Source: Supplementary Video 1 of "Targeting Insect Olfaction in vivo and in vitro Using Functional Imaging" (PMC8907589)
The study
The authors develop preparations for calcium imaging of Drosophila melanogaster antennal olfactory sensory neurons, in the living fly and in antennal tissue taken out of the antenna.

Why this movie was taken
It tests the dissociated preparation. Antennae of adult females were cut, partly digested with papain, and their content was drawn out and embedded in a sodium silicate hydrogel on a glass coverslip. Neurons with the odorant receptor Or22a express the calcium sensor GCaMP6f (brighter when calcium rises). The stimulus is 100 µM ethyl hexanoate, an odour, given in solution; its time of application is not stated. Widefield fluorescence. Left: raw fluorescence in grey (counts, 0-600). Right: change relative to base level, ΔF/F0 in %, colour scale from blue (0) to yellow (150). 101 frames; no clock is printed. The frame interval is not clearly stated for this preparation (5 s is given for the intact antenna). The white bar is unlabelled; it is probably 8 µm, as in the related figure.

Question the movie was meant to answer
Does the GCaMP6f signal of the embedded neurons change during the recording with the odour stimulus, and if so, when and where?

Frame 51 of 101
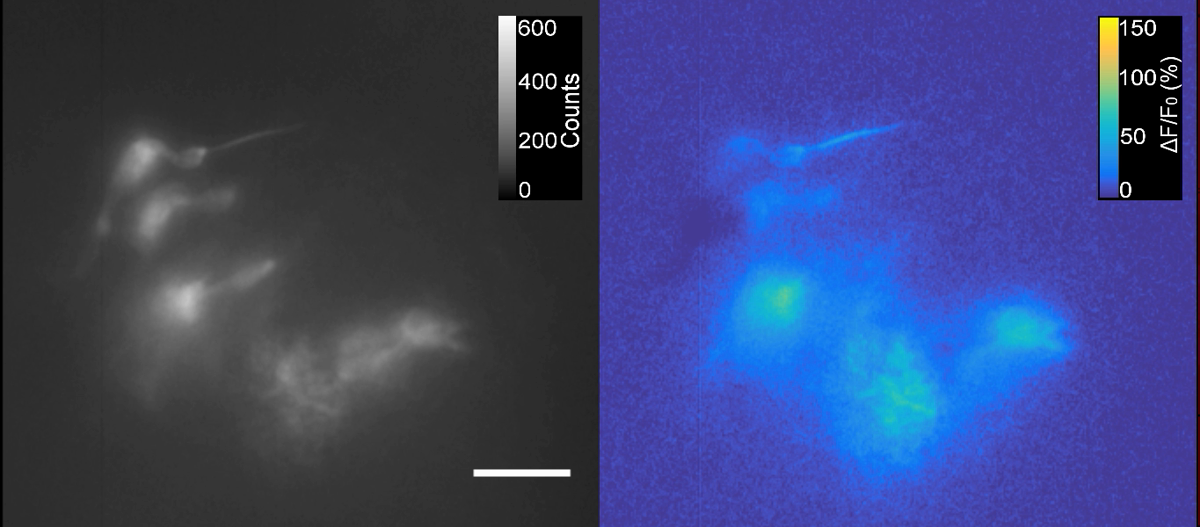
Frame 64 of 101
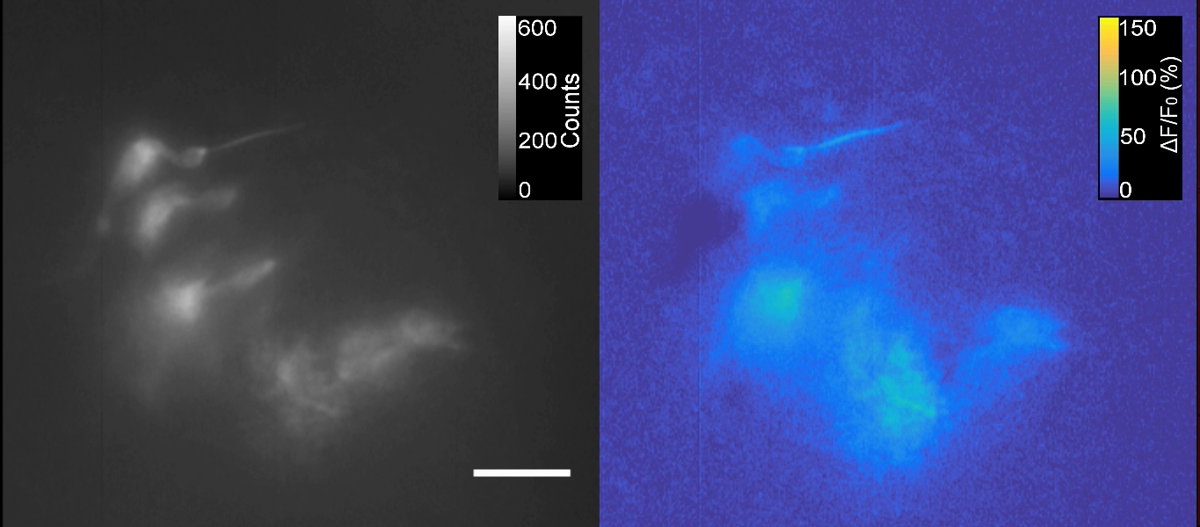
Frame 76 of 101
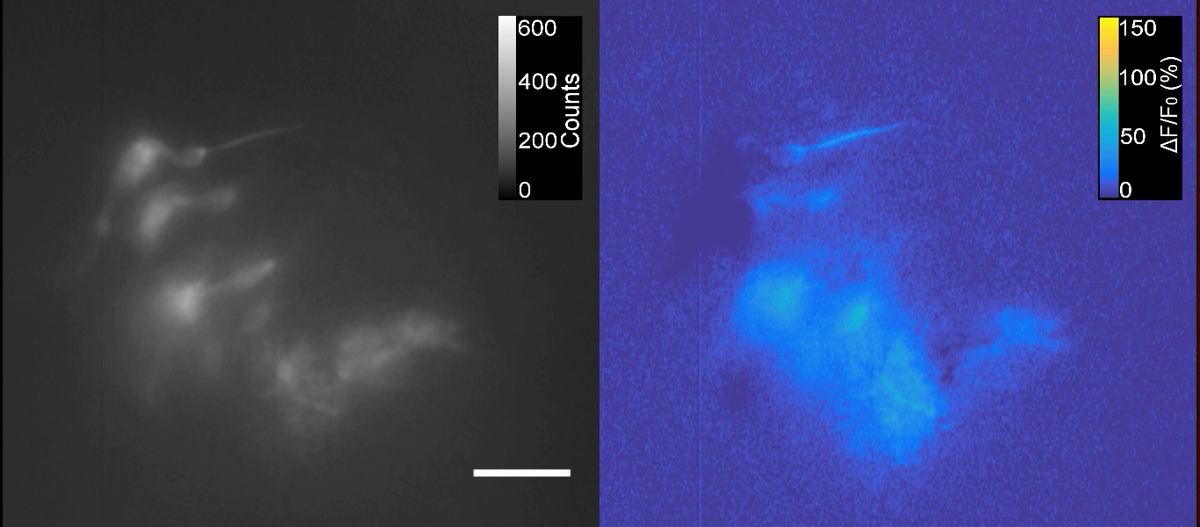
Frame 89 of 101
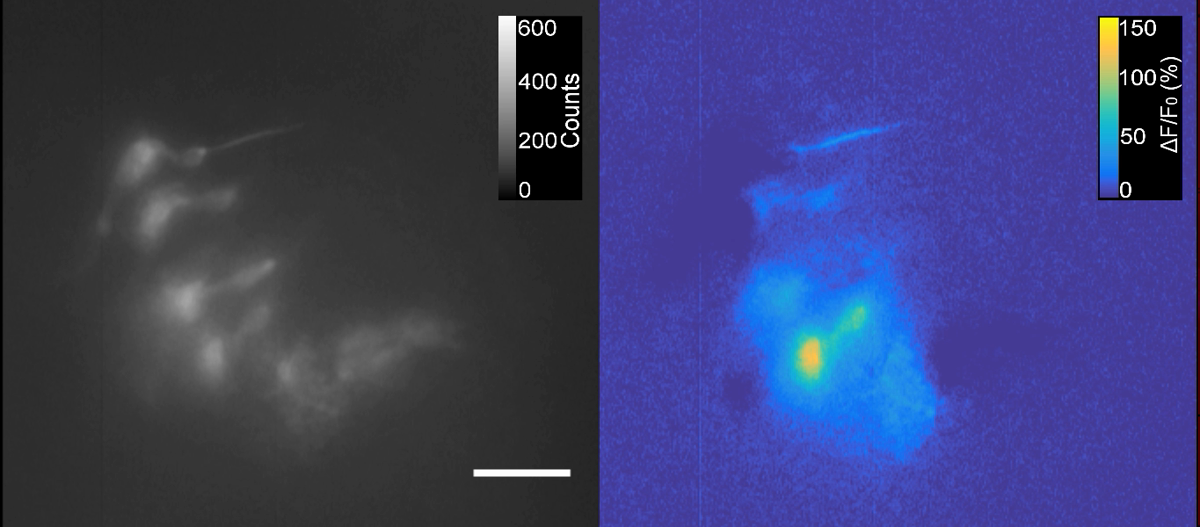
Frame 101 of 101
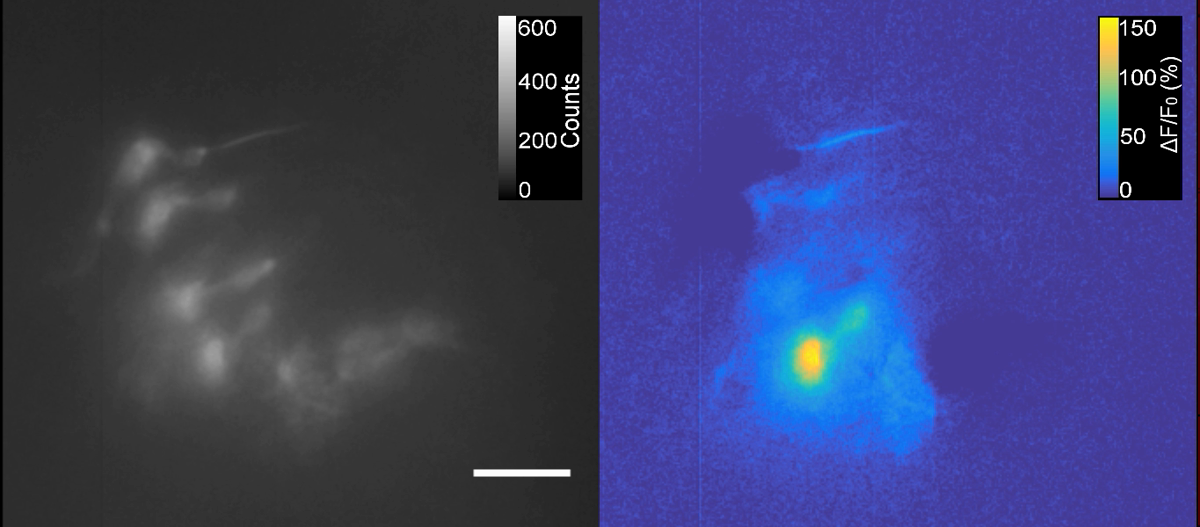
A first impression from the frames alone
A silent neuron loads with calcium late, dendrite first, and its soma stays loaded. Seen: the dendrite-like body stands out from about frames 66-72. The soma is faint at frame 78, rises steeply after frame 83, nears 145% ΔF/F0 by frames 95-98 and holds to the end, while the dendrite has already passed its peak near 80%. No distinct soma is visible there during the shared response, and F0 includes haze, so the true fold change is probably larger than displayed. Inference: the slow start and steep later rise suggest a threshold step, such as regenerative voltage-gated entry, store release or failing extrusion after long weak dendritic entry. Delayed odour arrival is a simpler option, but nearby cells responded more than 50 frames earlier. The held plateau could also be terminal calcium overload in a papain-injured cell.

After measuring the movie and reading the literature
One fly smell neuron lights up minutes late
In one recording of a clump of fly smell neurons given an odour, one of about seven outlined cells stayed dim while its neighbours lit up together, then brightened more than 40 frames later, first in its dendrite-like process and then in its cell body, which stayed bright to the end; the cause is untested.

What is not tested comes first. There is one cell, one event and one movie; no calcium-insensitive reference, viability dye, drug, or vehicle recording of equal length. Cause and mechanism are therefore inference.

What is seen is solid. Most of the dissociated Or22a neurons brighten together at about frame 22 and then fade. One of the seven regions outlined by the authors does not follow. It lies between the third soma and the branching network, both of which respond within a few frames of the shared onset. A dim body is there from the start, with the same local shape as the late one (correlation 0.92), so it did not drift or focus into view. Its width stays nearly constant while its late signal grows more than fivefold, and neighbours keep place and sharpness. Of 257 other positions tested in the cluster, none gained comparable local contrast late.

The dendrite-like body leaves baseline at about frame 65 and the soma at about 69; half-rise is at 73 and 85. The order holds at every threshold tried, including equal grey-level rises. The soma reaches about 142% on the displayed scale at frames 93-96, roughly 6.7-fold over its own haze-subtracted level, and falls only slightly by the end.

Some measurements cut against the first reader, or limit the claim. The soma is not absent beforehand. 'Silent' means only below a detection limit of several grey levels near bright cells. The dendrite contrast creeps upward from about frame 30, which could be weak early entry or merely fading haze beside it. The dendrite peaks near 70%, barely before the soma. No threshold step is visible: the rise is smooth and near-exponential. A steady entry seen through a cooperative sensor fits less well, so acceleration is likely, but a growing stimulus would do the same.

I favour late loss of calcium control in a stressed cell, at about 0.4. Delayed deregulation with a different delay in each cell is known in glutamate-exposed rat neurons, and dendrite-first calcium is known in Xenopus olfactory neurons, as cited in a check. A shielded cell reached late by odour and a spontaneous or injury-related load remain at about 0.25 each.

The source paper appears to outline this cell in Fig. 3C, describes nothing late, and plots averages only to 300 s, about frame 61 if frames are 5 s apart. Supplementary Figs 6 and 7 do not show it. What is new is narrow: one insect olfactory neuron loading late, dendrite first, just after the published traces end.

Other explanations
1. Late odour response of a shielded cell (gel, sheath or debris). About 0.25. For: starts in a dendrite-like body, where receptors are expected; digestion is partial. Against: it lies between neighbour 3 and the network, which both respond within a few frames of frame 22; a lag above 40 frames over micrometres needs a real barrier. No tracer test exists.
2. Spontaneous or injury-related load unrelated to odour. About 0.25. For: no vehicle data are shown beyond 300 s; cut fly neurites raise somatic GCaMP6f. Against: vehicle means are flat to 300 s, benzaldehyde traces only decline, to 200 s; injury signals in fly da neurons rise in seconds. One cell cannot separate this from the favoured reading.
3. Two overlapping objects rather than one neuron. About 0.07. For: widefield, no z-stack; bridge half-rise (81-82) is faint. Against: bridge brightens and joins them into one late region.
4. Focus or drift. Below 0.03.
5. Fading haze unmasking a cell already loaded. Below 0.02 for the soma, since raw counts rise 84 to 151; it may explain the weak early dendrite creep.

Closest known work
NEAREST: PMC9313431 (opened): delayed calcium deregulation, stochastic per neuron, in glutamate-exposed rat cortical neurons. Same: late rise in single cells under agonist. Differs: species, agonist, longer delays (example about 30 min), many cells. Left as new: one insect olfactory neuron, with dendrite before soma.
PMC8907589 (opened): source; cell outlined, late event neither plotted nor described.
PMC6038709 (opened): CALX exchanger high in outer dendrites, almost absent in somata; cites Xenopus work with dendrite first and soma delayed and weaker. Dendrite-first order is therefore known; here the soma ends stronger.
PMC4751262 (opened): Or22a soma, inner and outer dendrite imaged separately; no minutes-late cell in passages read.
PMC8953358, PMC11241008 (opened): opening the mitochondrial pore slowly raises calcium in Orco/Or22a neurons; drug-induced.
PMC4547083 (opened): ATP falls faster in dendrites under NMDA, but calcium rises similarly in both compartments, which does not support a general dendrite-first rule.
PMC8777253 (opened): thecogen cells envelop soma and inner dendrite; relevant to shielding.
PMC11379402 (opened): neurite injury raises somatic GCaMP6f in fly da neurons within seconds, as a wave from the injured neurite.

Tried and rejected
Focus entry and drift. Haze unmasking of the soma. Spliced or repeated frames. Late rise as a general field effect: 0 of 257 null positions. Dendrite lead as a detection-threshold effect: holds at equal grey-level rises and after detrending. Abrupt threshold step: rise is smooth. My own earlier idea that sensor cooperativity alone, with steady entry, explains the acceleration: fits less well than an exponential (41.6 against 10.8), though it is not excluded if entry itself grows. A logistic fitted over frames 62-97 leaves systematic early residuals. First colour-bar decode used wrong columns, redone in a check. Early dendrite creep, frames 30-60, is left open.

